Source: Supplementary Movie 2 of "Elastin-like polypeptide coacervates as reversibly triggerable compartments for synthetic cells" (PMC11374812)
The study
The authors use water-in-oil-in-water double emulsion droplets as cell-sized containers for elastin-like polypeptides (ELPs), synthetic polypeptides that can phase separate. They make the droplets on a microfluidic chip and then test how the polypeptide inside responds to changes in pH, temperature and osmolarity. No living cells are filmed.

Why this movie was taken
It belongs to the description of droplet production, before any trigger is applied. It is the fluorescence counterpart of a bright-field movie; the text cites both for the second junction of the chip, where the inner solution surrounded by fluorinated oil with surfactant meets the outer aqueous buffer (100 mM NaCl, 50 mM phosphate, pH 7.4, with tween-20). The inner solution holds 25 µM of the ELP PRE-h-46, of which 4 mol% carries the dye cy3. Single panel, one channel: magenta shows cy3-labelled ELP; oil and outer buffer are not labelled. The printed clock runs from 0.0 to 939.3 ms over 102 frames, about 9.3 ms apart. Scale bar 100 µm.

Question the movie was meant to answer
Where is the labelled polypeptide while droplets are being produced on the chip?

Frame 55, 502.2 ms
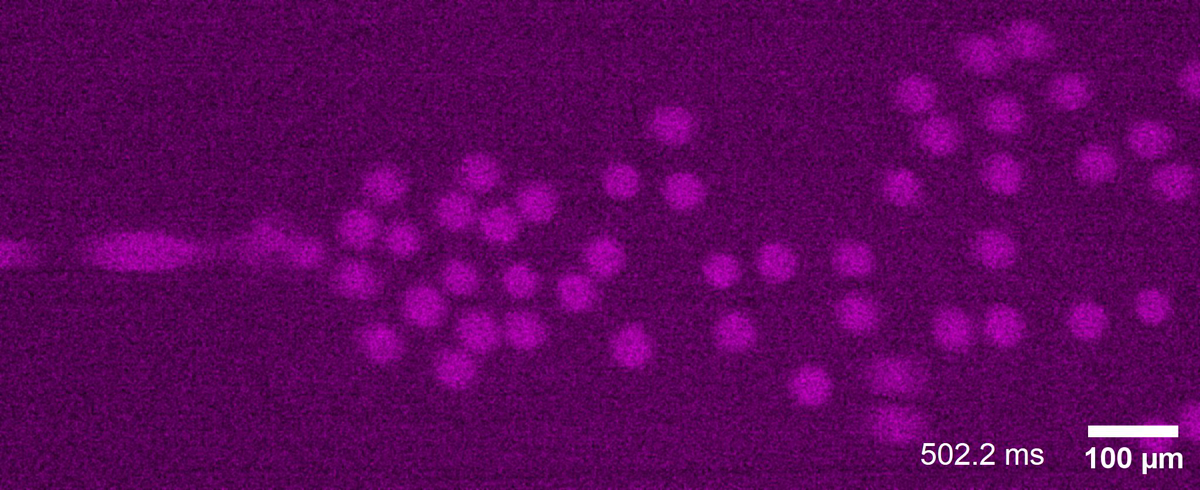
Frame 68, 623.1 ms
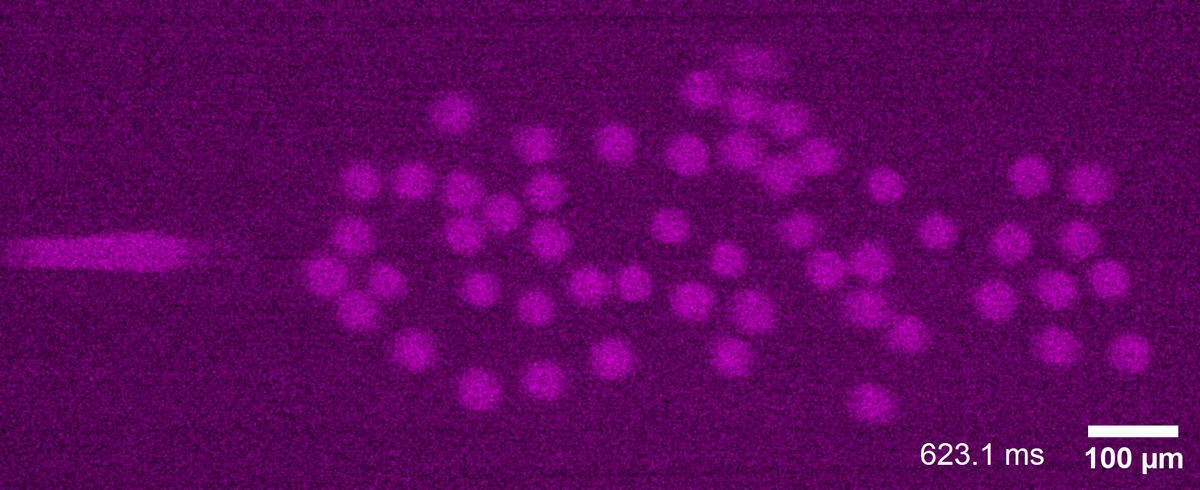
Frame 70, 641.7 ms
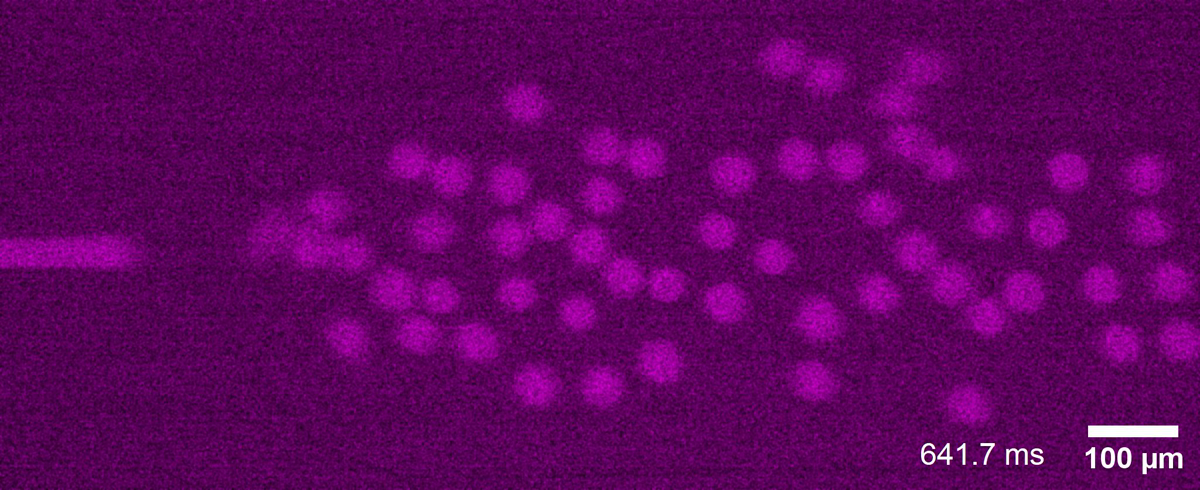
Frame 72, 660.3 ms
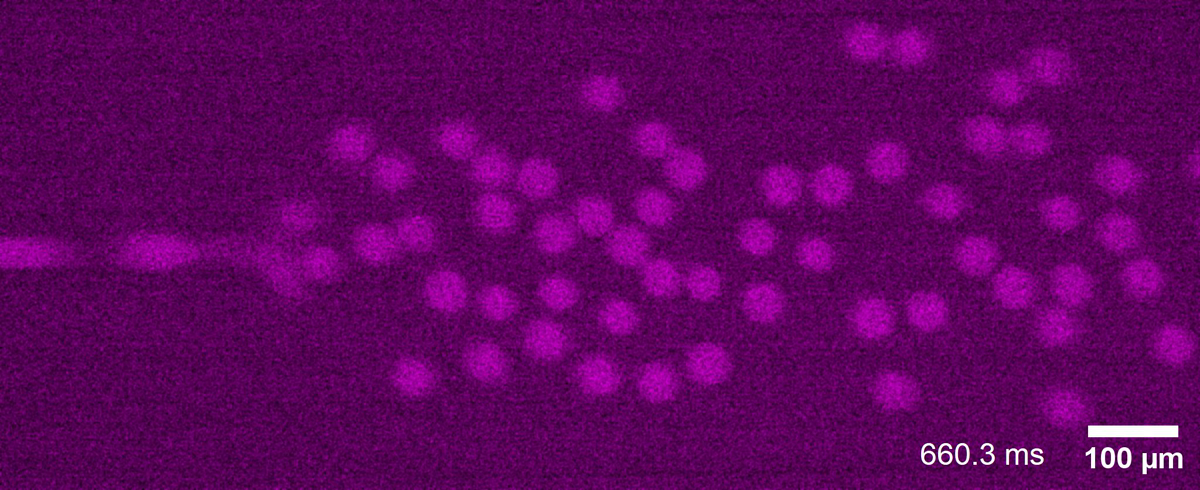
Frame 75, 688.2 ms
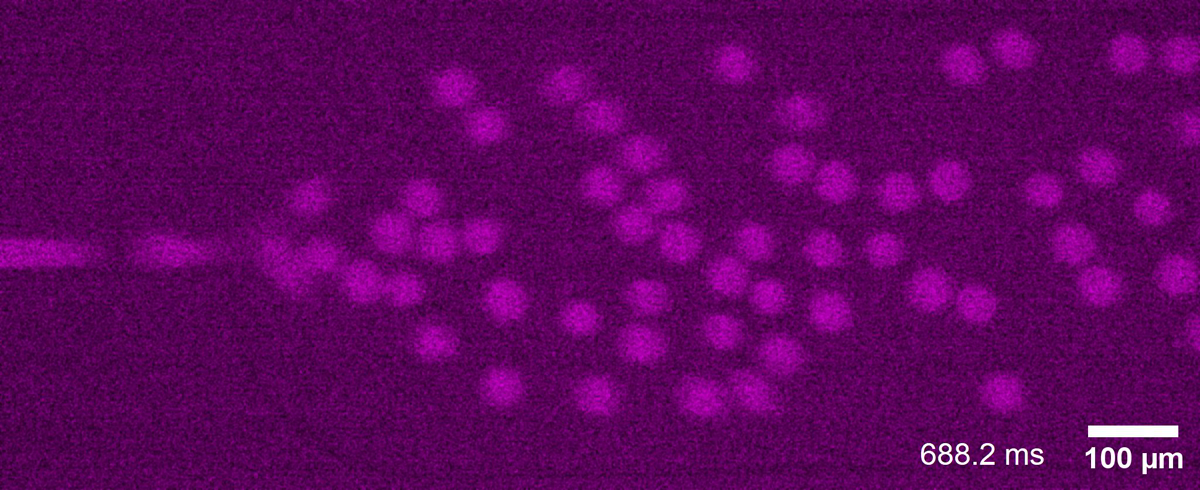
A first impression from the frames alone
Small droplets form an evenly spaced axial row, possibly a record of the plug cycle. Seen: in frames 58-68, and most clearly in frame 64, about four of the smaller ELP droplets lie in a loose row near the flow axis while full-size droplets are pushed to either side. In frame 64 I read neighbour spacings of roughly 58-68 µm by eye. Inference: one small droplet per plug every ~26 ms, drifting at about 2.5 mm/s, would give a spacing near 65 µm, so successive plug ends may each drop one small compartment on the axis. This would make the size defect periodic and sorted in space, not random scatter. The notes link small droplets to the plug cycle but do not describe the row or the lateral sorting. Caution: only about one droplet in seven is small overall, fewer than one per plug, so the row may reflect a period when most plugs produced one.

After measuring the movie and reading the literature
Plug cycle drops small droplets near centre line
In one movie of a chip that breaks long water plugs into about five protein-filled droplets each, 19 of 35 plug cycles gave one distinctly small droplet, released at about the same moment of the cycle and near the centre line, so four plugs in succession left a short-lived, evenly spaced row.

The chip makes protein-filled droplets in two steps: long aqueous plugs separated by oil gaps reach the second junction, and each is cut into about five droplets. The first reader saw small droplets in a loose axial row and suggested that each plug end leaves one behind. I fitted and tracked all droplets.

What cannot be settled comes first. In fluorescence the break-up itself is not resolved, so whether the small droplet is the plug's last piece is inferred. In bright-field Movie 1, one event shows a tail remnant ahead of the oil gap and a small droplet in the chamber in the next frame, but six small droplets there lay 8-97 µm off axis. Centring is therefore shown in one movie and not in the other.

The row is real. Small droplets are a discrete class, 25 of 253 tracks at 37-38 µm. Four of them, from four consecutive plug cycles, keep spacings of 61-77 µm in frames 59-67, then spread. Speed times plug period predicts 72 µm.

Both tests the first reader set were passed. Ten of ten small droplets caught near the junction were within 13 µm of the axis; larger ones had a median of 43 µm, though 13 of 64 were as close as 12 µm. At x=450 px the medians are 26 and 74 µm. Small arrivals at x=380 are locked to the 25.7 ms cycle (R=0.74, n=17, p=5e-5). The pattern fades downstream.

Not every plug makes one: 19 of 35 cycles do, in chance-like runs. Sixteen cycles have a 38.7-41 µm droplet at the same phase, and only two have both (8.7 expected, p=5e-6, post hoc). No circular shift gives so little overlap, and 41-44 µm droplets show no such exclusion. So 33 of 35 cycles have an undersized droplet, of which the smaller version starts on the axis. Against a simple remainder rule, volume and number per plug did not differ.

The paper calls the product monodisperse and pools sizes in one histogram; the production text, Fig. 1 and the supplement do not mention this. Mismatched break-up clocks are known in double emulsions, and an odd last piece is expected. This is a new case of a known kind, of practical interest for size control.

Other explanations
1. Chance row in a crowd: against it are the discrete class, shuffle p=5e-5, phase locking p=5e-5 and 10 of 10 starting within 13 µm of the axis. For it: runs of small-producing cycles are chance-like, so that four came in succession may be luck. About 2% for the lateral and timing pattern.
2. Size artefact (focus, motion blur, crowding): against, amplitude matches, crowding bias is small and positive, size scatter within tracks is about 1 µm. About 3%.
3. Aliased plug period: the wavelength of 290 µm roughly agrees with plug length read by eye in Movie 1, a different recording. About 5%; the lock to the cycle would remain.
4. First piece of the next plug rather than the tail: not excluded in Movie 2; one Movie 1 event favours the tail. About 15%.
5. Migration of small droplets to the axis downstream: against, they start on it and drift away, median 18 to 47 µm. About 3%.
6. Exactly one 37-38 µm droplet per plug: rejected, 19 of 35 cycles.

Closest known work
Nearest opened: PMC9694789 (passages read): core and shell break-up can mismatch in double emulsions, so only one in three shells may hold a core. Same: two unmatched break-up clocks give a patterned population. Differs: other device, outcome is empty shells, no lateral pattern.
PMC13623284 (passages read): two-step flow-focusing double emulsions, with a 'drop-in-plug' regime of small cores in thick shells. Differs: one core in an oil plug, not an aqueous plug cut into several.
PMC4735860 (passages read): similar pinch-off; occasional ~1 µm octanol satellites, not small aqueous droplets.
PMC10055132, PMC11278866, PMC4761913 (search openings only): engineered satellite separation; breakup modes.
That cutting a finite plug leaves an odd last piece is general knowledge. Left as possibly new: the two alternative undersized outcomes per plug and the centre-line start of the smaller one, in this one movie.

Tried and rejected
Persistent row: no, runs are chance-like (p=0.28) and the one row lasts about frames 59-67. Per plug, droplet number (p=0.29), largest droplet (p=0.19) and volume (177 ± 34 vs 198 ± 44 pL) do not separate plugs with and without small droplets, so 'an oversized last droplet instead of a small one' was dropped. Phase locking is lost by x=600 px (p=0.54). Lateral distance does not rise with size among larger droplets; rho is -0.26, opposite to a general size rule. Automatic ring detection in Movie 1 failed. Per-plug counts are approximate because tracks are fragmented.

